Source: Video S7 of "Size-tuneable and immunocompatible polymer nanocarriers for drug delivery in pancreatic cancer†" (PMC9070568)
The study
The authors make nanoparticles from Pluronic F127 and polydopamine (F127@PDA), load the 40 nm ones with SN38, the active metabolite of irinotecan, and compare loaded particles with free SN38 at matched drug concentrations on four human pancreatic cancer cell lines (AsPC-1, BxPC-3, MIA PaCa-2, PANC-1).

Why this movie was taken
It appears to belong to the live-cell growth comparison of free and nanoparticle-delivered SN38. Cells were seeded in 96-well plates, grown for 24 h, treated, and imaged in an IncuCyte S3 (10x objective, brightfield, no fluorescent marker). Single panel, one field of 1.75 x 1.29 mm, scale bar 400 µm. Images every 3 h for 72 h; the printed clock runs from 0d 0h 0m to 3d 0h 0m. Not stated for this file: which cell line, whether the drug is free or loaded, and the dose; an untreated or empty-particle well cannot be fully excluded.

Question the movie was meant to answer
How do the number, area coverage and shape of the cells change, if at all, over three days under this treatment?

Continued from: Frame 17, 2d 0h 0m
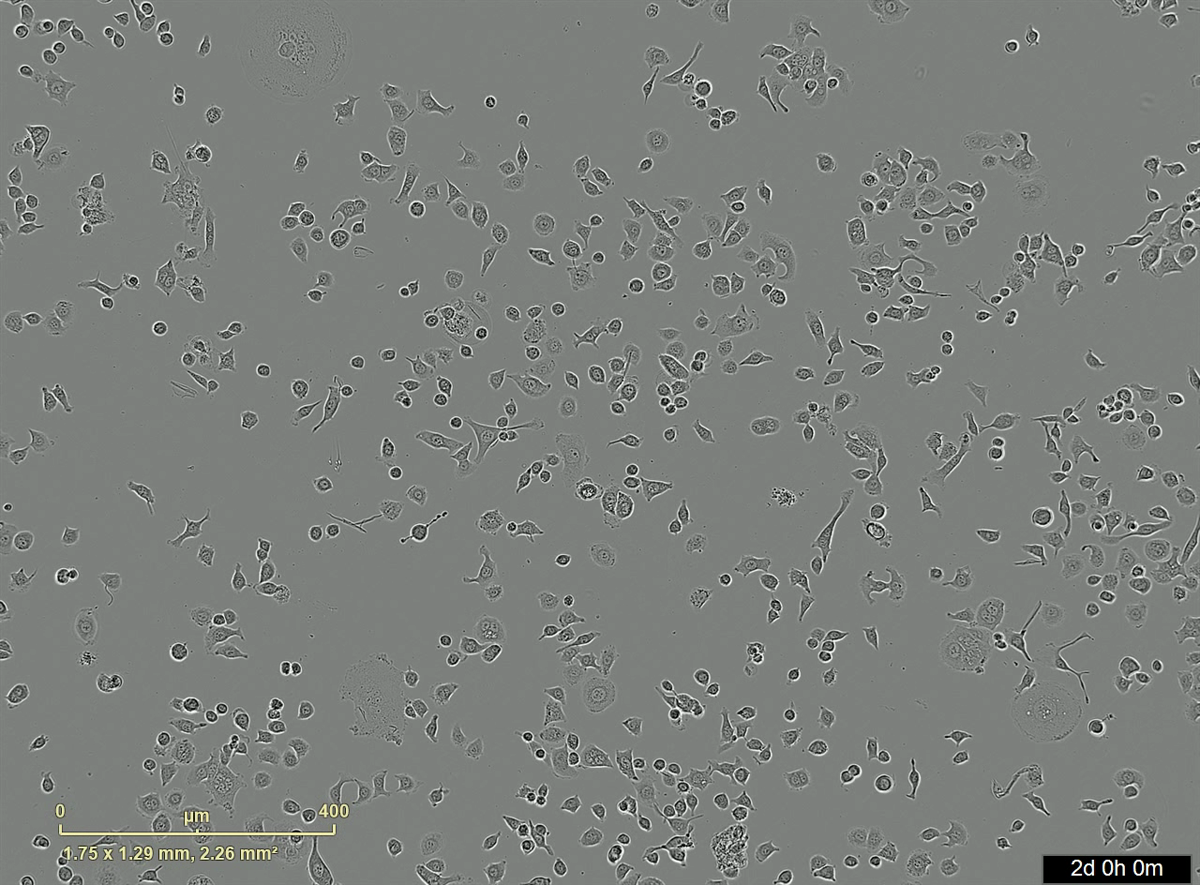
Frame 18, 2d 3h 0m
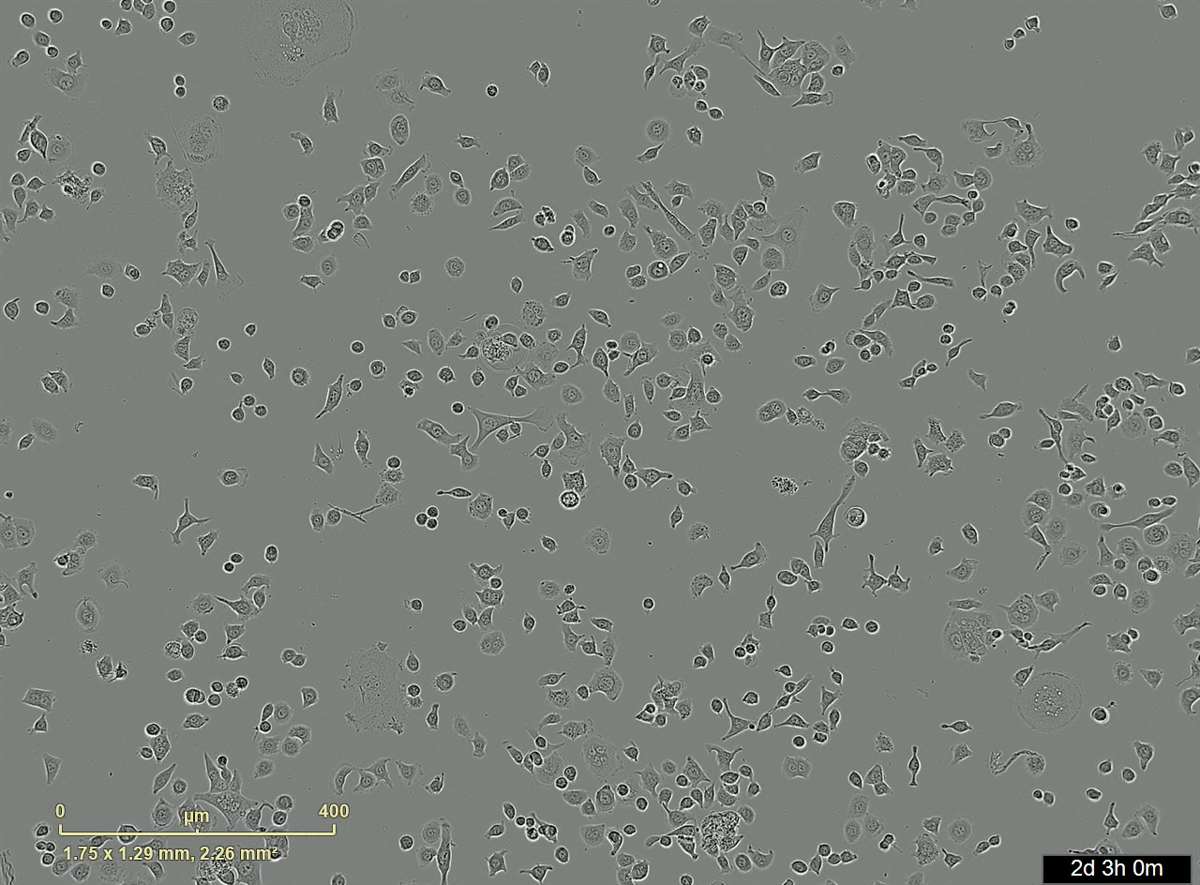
At least some cells are still completing division two days in. The best example is toward the right margin, where a large, bright, round cell at 48 h is replaced at almost the same spot by two flattening cells pressed along a straight border. Daughters re-forming adhesions would look like this, though neighbours could have moved in. A complete cycle block therefore still looks unlikely, but numbers show no clear gain, so division is probably slow or offset by losses. The two-lobed oval nearby remains joined; three hours exceeds typical furrowing, so a binucleate cell or unseparated daughters are likelier than ongoing cleavage.

Beside the long spindle, the thick-rimmed body and its round neighbour give way to one large sphere with granular contents. It could be a swollen dying cell or a rounded survivor, so degeneration is unproven. A touching pair just below pulls in its broad edges, leaving thin processes, as actomyosin contraction between remaining adhesions would do. The blebbed remains stay inert, and no wave of death follows.

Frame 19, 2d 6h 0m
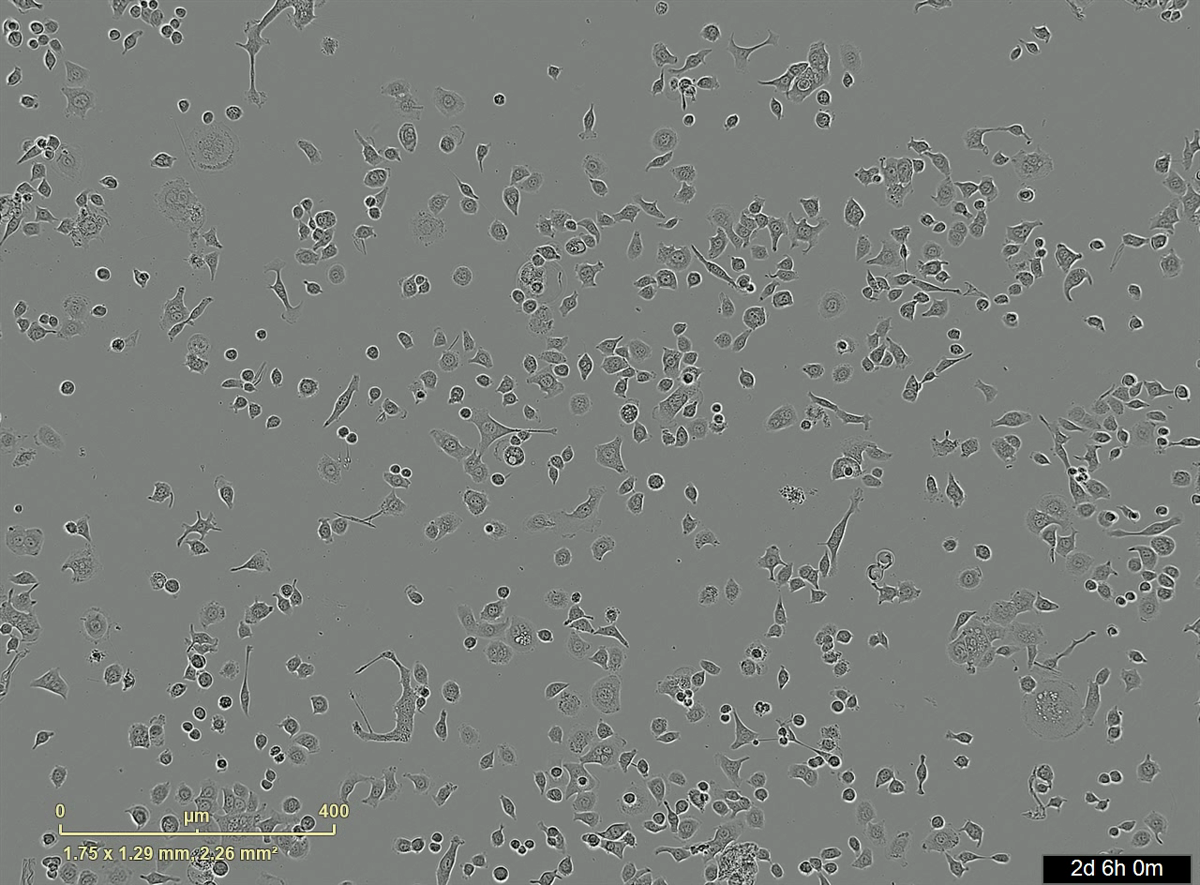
The population remains alive and motile with no clear net growth, while two giant cells abruptly contract. The top-edge giant turns from a thin sheet into a narrow body trailing a long process, and the lower-left giant pulls into a hooked crescent with thin arms. Actomyosin tension probably won out over weakening adhesions, leaving processes where grip persisted. The lower-right giant stays disc-shaped, so this is not a uniform response.

The two-lobed oval spreads flatter but still does not separate, favouring a binucleate cell, probably from failed cytokinesis or fusion. The likely daughters toward the right margin stay together and flatten further, supporting a completed division.

Beside the long spindle, the granular sphere is gone; two pale, hollow-looking bodies lie about 75 µm away. They may be its swollen remains, but a link is unproven. Nearby, one cell seems to hold a dark round body, through engulfment or simple overlap. Clear death remains sporadic.

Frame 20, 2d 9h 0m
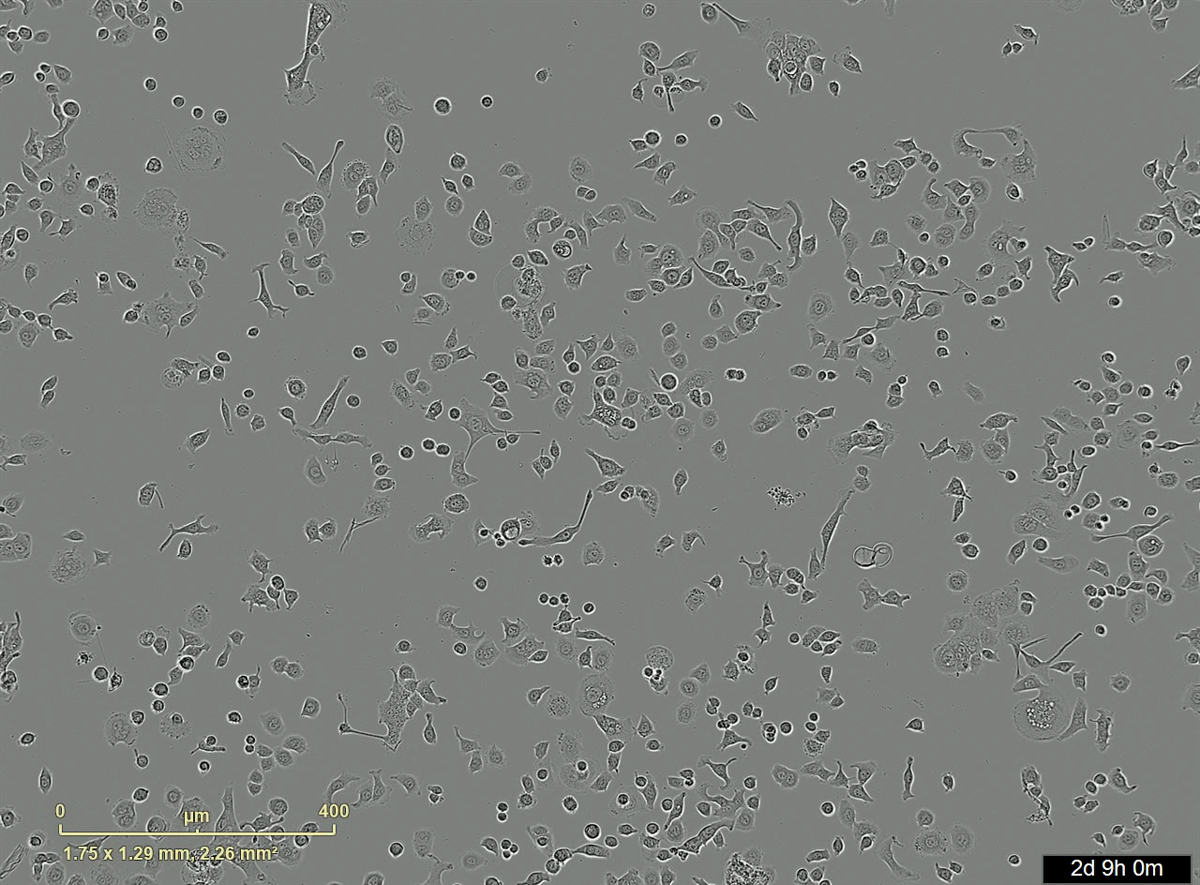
The population stays alive, motile and sparse with no clear net growth, while one probable dying cell swells further. Its two hollow bodies, near the foot of the long spindle, enlarge from roughly 25 to 35 µm each and press together as smooth, clear spheres. Water is probably entering membrane blebs after the cell loses ion control, as in necrosis or late apoptosis. This ballooning differs from the shrunken, blebbed remains nearby, which stay inert. Neither death can be tied to SN38, and death remains sporadic.

The likely daughters toward the right margin spread into broad, thin sheets along their straight border, so they have re-formed firm adhesions. The two-lobed oval remains undivided, as a binucleate cell would.

The giants continue to reshape independently: the lower-left one withdraws its upper arm and gathers into a granular body with one thin process, and the top-edge one stays stretched but shifts sideways. The lower-right one remains a disc, but its central bright granules grow into clear vacuoles, the largest about 7 µm across, and their total area nearly doubles. It is taking in or retaining fluid while still firmly attached, probably in swollen endocytic compartments.

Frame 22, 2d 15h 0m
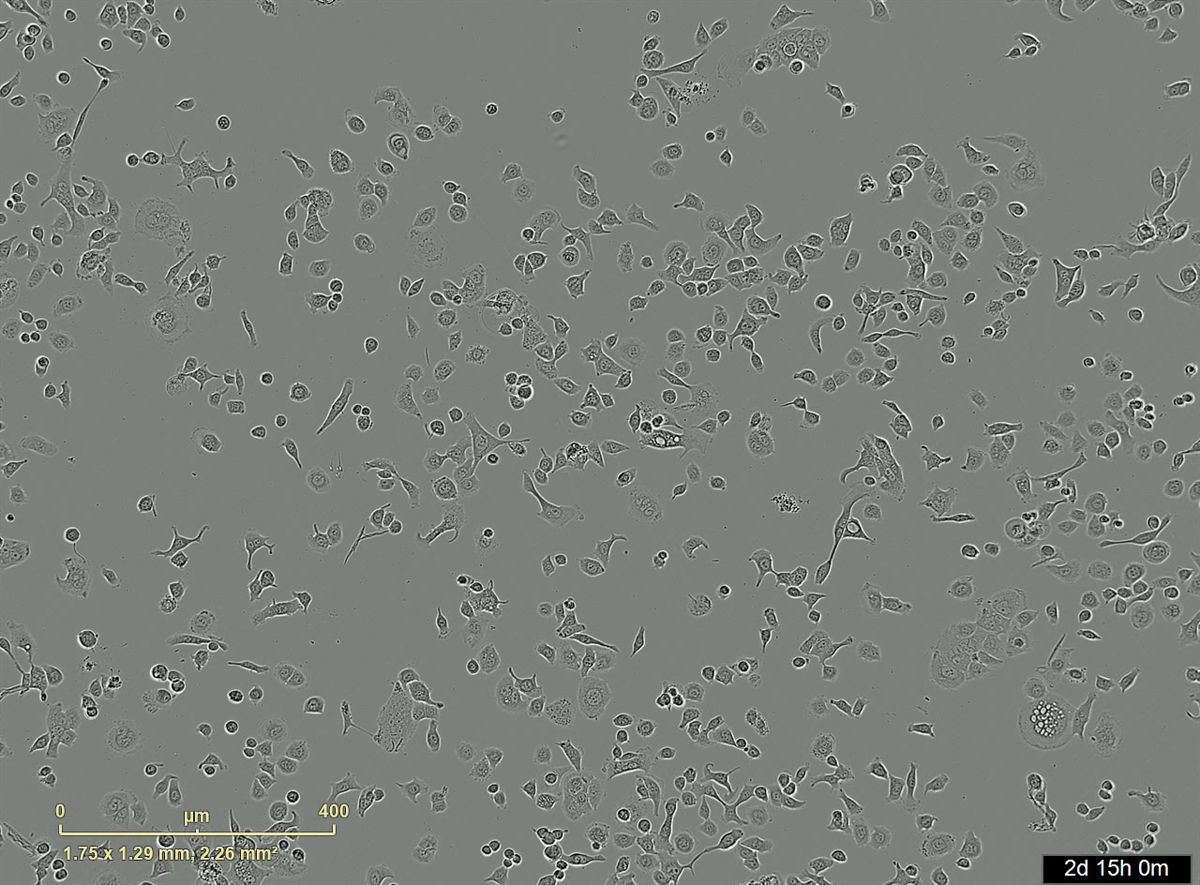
The lower-right giant fills further with fluid while staying attached. The vacuoles around its centre become a packed cluster, the largest about 7-9 µm across, within an almost unchanged disc outline. Endosomes or macropinosomes are probably fusing and swelling, as described for macropinosome-derived vacuoles in other cancer cells (PMC4329815), though distended ER or lipid droplets would look similar. It is not alone: a large cell near mid-field holds a few bright vacuoles that become fewer and larger, and the top-edge giant is packed with them at 60 h. Stress or drug exposure could drive this, but other cells look normal, and particles cannot be seen.

The ballooned body near the long spindle ends its course: its two spheres become one by 60 h, through merger or loss of one, and are gone by 63 h. Rupture or detachment fits a dead cell. A spindle neighbour now surrounds a clear oval, either its own vacuole or a trapped remnant.

The top-edge giant contracts into a compact, vacuole-filled body by 60 h, then disappears, probably by crawling out of view or detaching. Elsewhere, most cells remain attached and motile, total number shows no clear gain, and no wave of death follows.

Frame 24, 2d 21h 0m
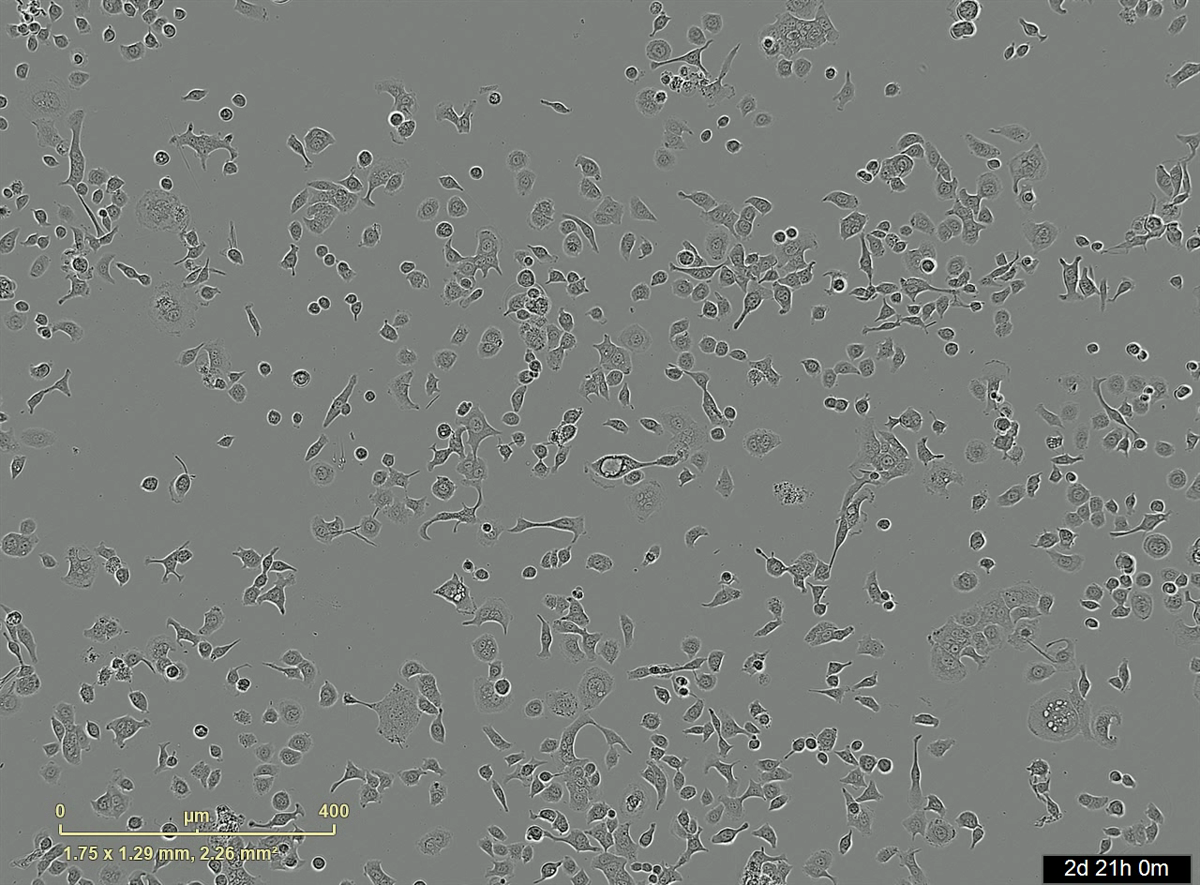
The lower-right giant is partly reversing its vacuolation, so the swelling was not a one-way course to death. Its vacuoles stay packed at 66 h while the cell body draws in around them. By 69 h the cell is a broad, thin sheet again, with fewer and mostly smaller vacuoles covering about half the earlier area. If they are endocytic, they are probably losing water, breaking up or fusing with the plasma membrane. Its adhesions and actin machinery evidently still work.

Near mid-field, another vacuole-rich cell goes the other way. Its largest vacuole is about 14 µm across at 63 h; at 66 h one clear compartment of about 27 µm sits among many small vacuoles, and by 69 h the elongated cell encloses a thick-rimmed chamber of about 33 µm. Vacuoles merging and swelling is the simplest reading, since the small ones dwindle as the large one grows, but engulfment of another cell cannot be excluded at 3 h sampling. The spindle at right also no longer shows its clear oval distinctly, while its edge spreads.

Most cells remain attached and keep rearranging, with at most a small net gain and no wave of death. The population thus still looks slow-growing or balanced by losses, without showing that SN38 is the cause.

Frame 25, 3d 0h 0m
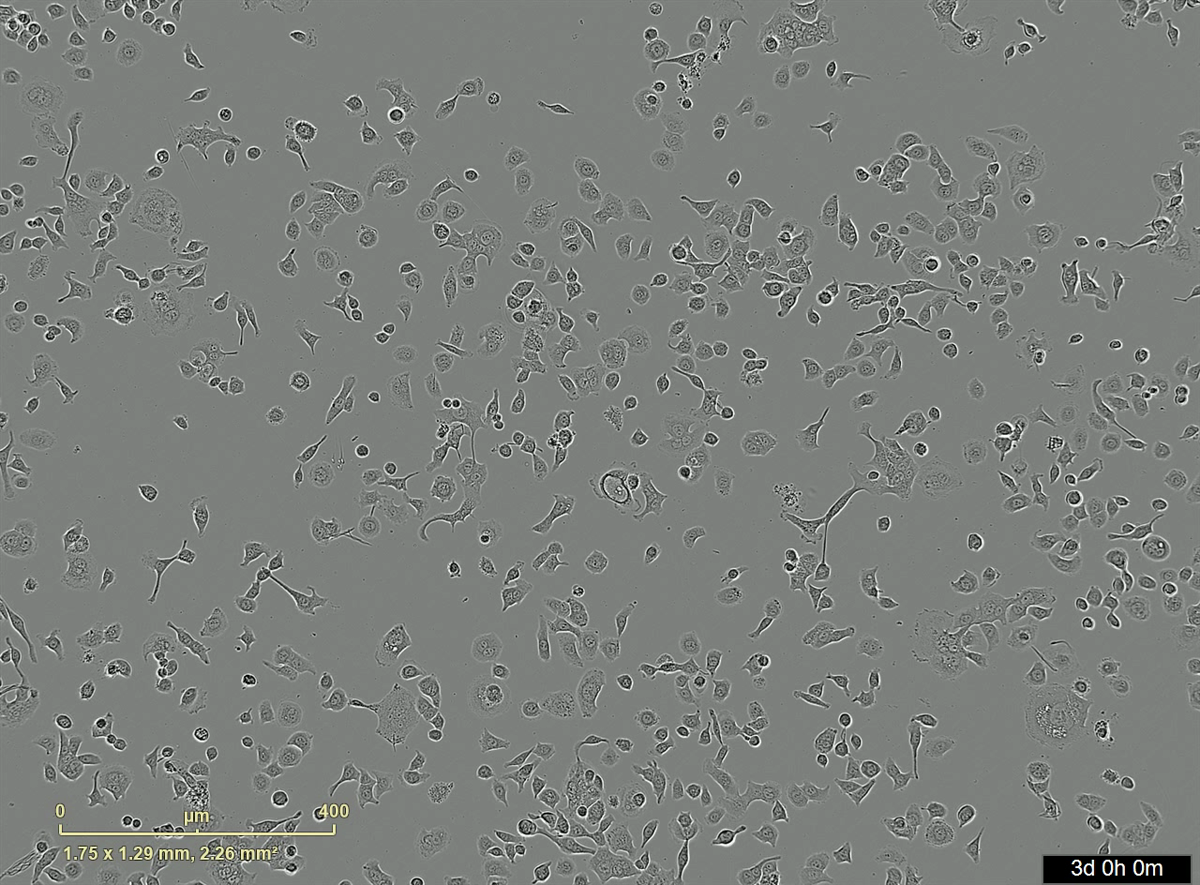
The population reaches three days alive, motile and sparse. It has two to two-and-a-half times as many cells as at the start and covers about three times the area, but shows little net gain in this last interval. Partial SN38 arrest could explain that, as could a slow-cycling culture or growth offset by scattered losses; without a control, this movie cannot choose.

The lower-right giant stays broadly spread while its remaining large vacuoles give way to a dense field of small ones, strengthening the case for reversible swelling: fluid is being lost or compartments are breaking up, not fully cleared. Its crescent-shaped neighbour collapses into a small, lumpy cluster, probably an apoptotic death. The old blebbed remains loosen into scattered fragments, perhaps through decay or tugging by the spindle cell now touching them.

Near mid-field, the cell with the thick-rimmed chamber withdraws its long processes and curls around it. The chamber swells to about 45 µm, clear apart from a few granules, so fluid is still accumulating inside. The spindle right of centre draws out a thin tether ending at a compact cell, showing that traction and adhesion still operate.

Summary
Pancreatic cancer cells hold the plastic through adhesions, crawl by actin protrusion and round up to divide. SN38 would trap topoisomerase I and damage replicating DNA, but neither drug nor damage is visible here. At 0 h the cells are sparse and mostly compact, with a few giants already present. By 21 h they are clearly more numerous, and some have flattened or stretched into spindles. Probable divisions at 27–30 h, 39–45 h and around 51 h, the last pair spreading by 57 h, argue against a complete cycle block. Deaths are scattered: a probable apoptosis at 30–33 h, a ballooning body at 54–63 h and a collapse near 72 h. Giants repeatedly spread and contract as the balance of adhesion and actomyosin tension shifts, at least one is probably multinucleate, and several large cells fill with vacuoles after 45 h. By 72 h cell number has risen two- to two-and-a-half-fold, although single 3–6 h steps after 48 h are too short to show the slow growth.

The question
The movie answers this partly. Number rises two- to two-and-a-half-fold, fastest in the first day and by only about 10–20% in the third. Coverage rises about threefold, from 8–10% to roughly 23–30% depending on how the bright cell rims are treated, leaving most plastic bare. Compact round cells give way to more flattened, polygonal and spindle cells with visible nuclei, so average cell area probably increases by a fifth or more. Partial S/G2 arrest could cause slow growth with enlargement, but so could ordinary spreading in a slow-cycling culture. In the paper's companion well of the same format, number rises only about 1.4-fold, nearly levelling off after about 45 h, while coverage doubles. This well therefore grows better, but treatment, dose and line are stated for neither, so the pair cannot show whether SN38 acted or whether nanoparticle delivery matters.

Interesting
1. The lower-right giant fills with vacuoles from about 51 to 63 h, then breaks them down into many small ones by 72 h while staying attached. A mid-field cell instead gathers its vacuoles into one thick-rimmed chamber that grows from about 14 to 45 µm. Fusing, swelling endosomes or macropinosomes could do both. Reversal in the giant is fairly certain and merging in the mid-field cell likely, but the compartment is unknown and engulfment of a cell not excluded. Fluorescent dextran, LAMP1 and ER markers, a membrane label and labelled particles would test it.

2. On the right, a large rounded cell seen at 39 and 42 h is replaced by 45 h by a patch split by straight borders. It could be a slow, perhaps multipolar division, or neighbours packing in; moderate confidence for division. H2B and tubulin reporters at 10 min intervals would decide.

3. The top-edge giant shows at least six nucleus-like bodies at 42 h, and an oval partly partitioned at 45 h still keeps two nuclei together at 72 h. Polyploidy through failed cytokinesis or fusion is plausible: moderate confidence for the oval being binucleate, since tightly joined daughters would look similar, and low for the giants' origin. Lineage tracking, DNA-content measurement and mixed-colour cultures, with and without SN38, would test origin and survival.

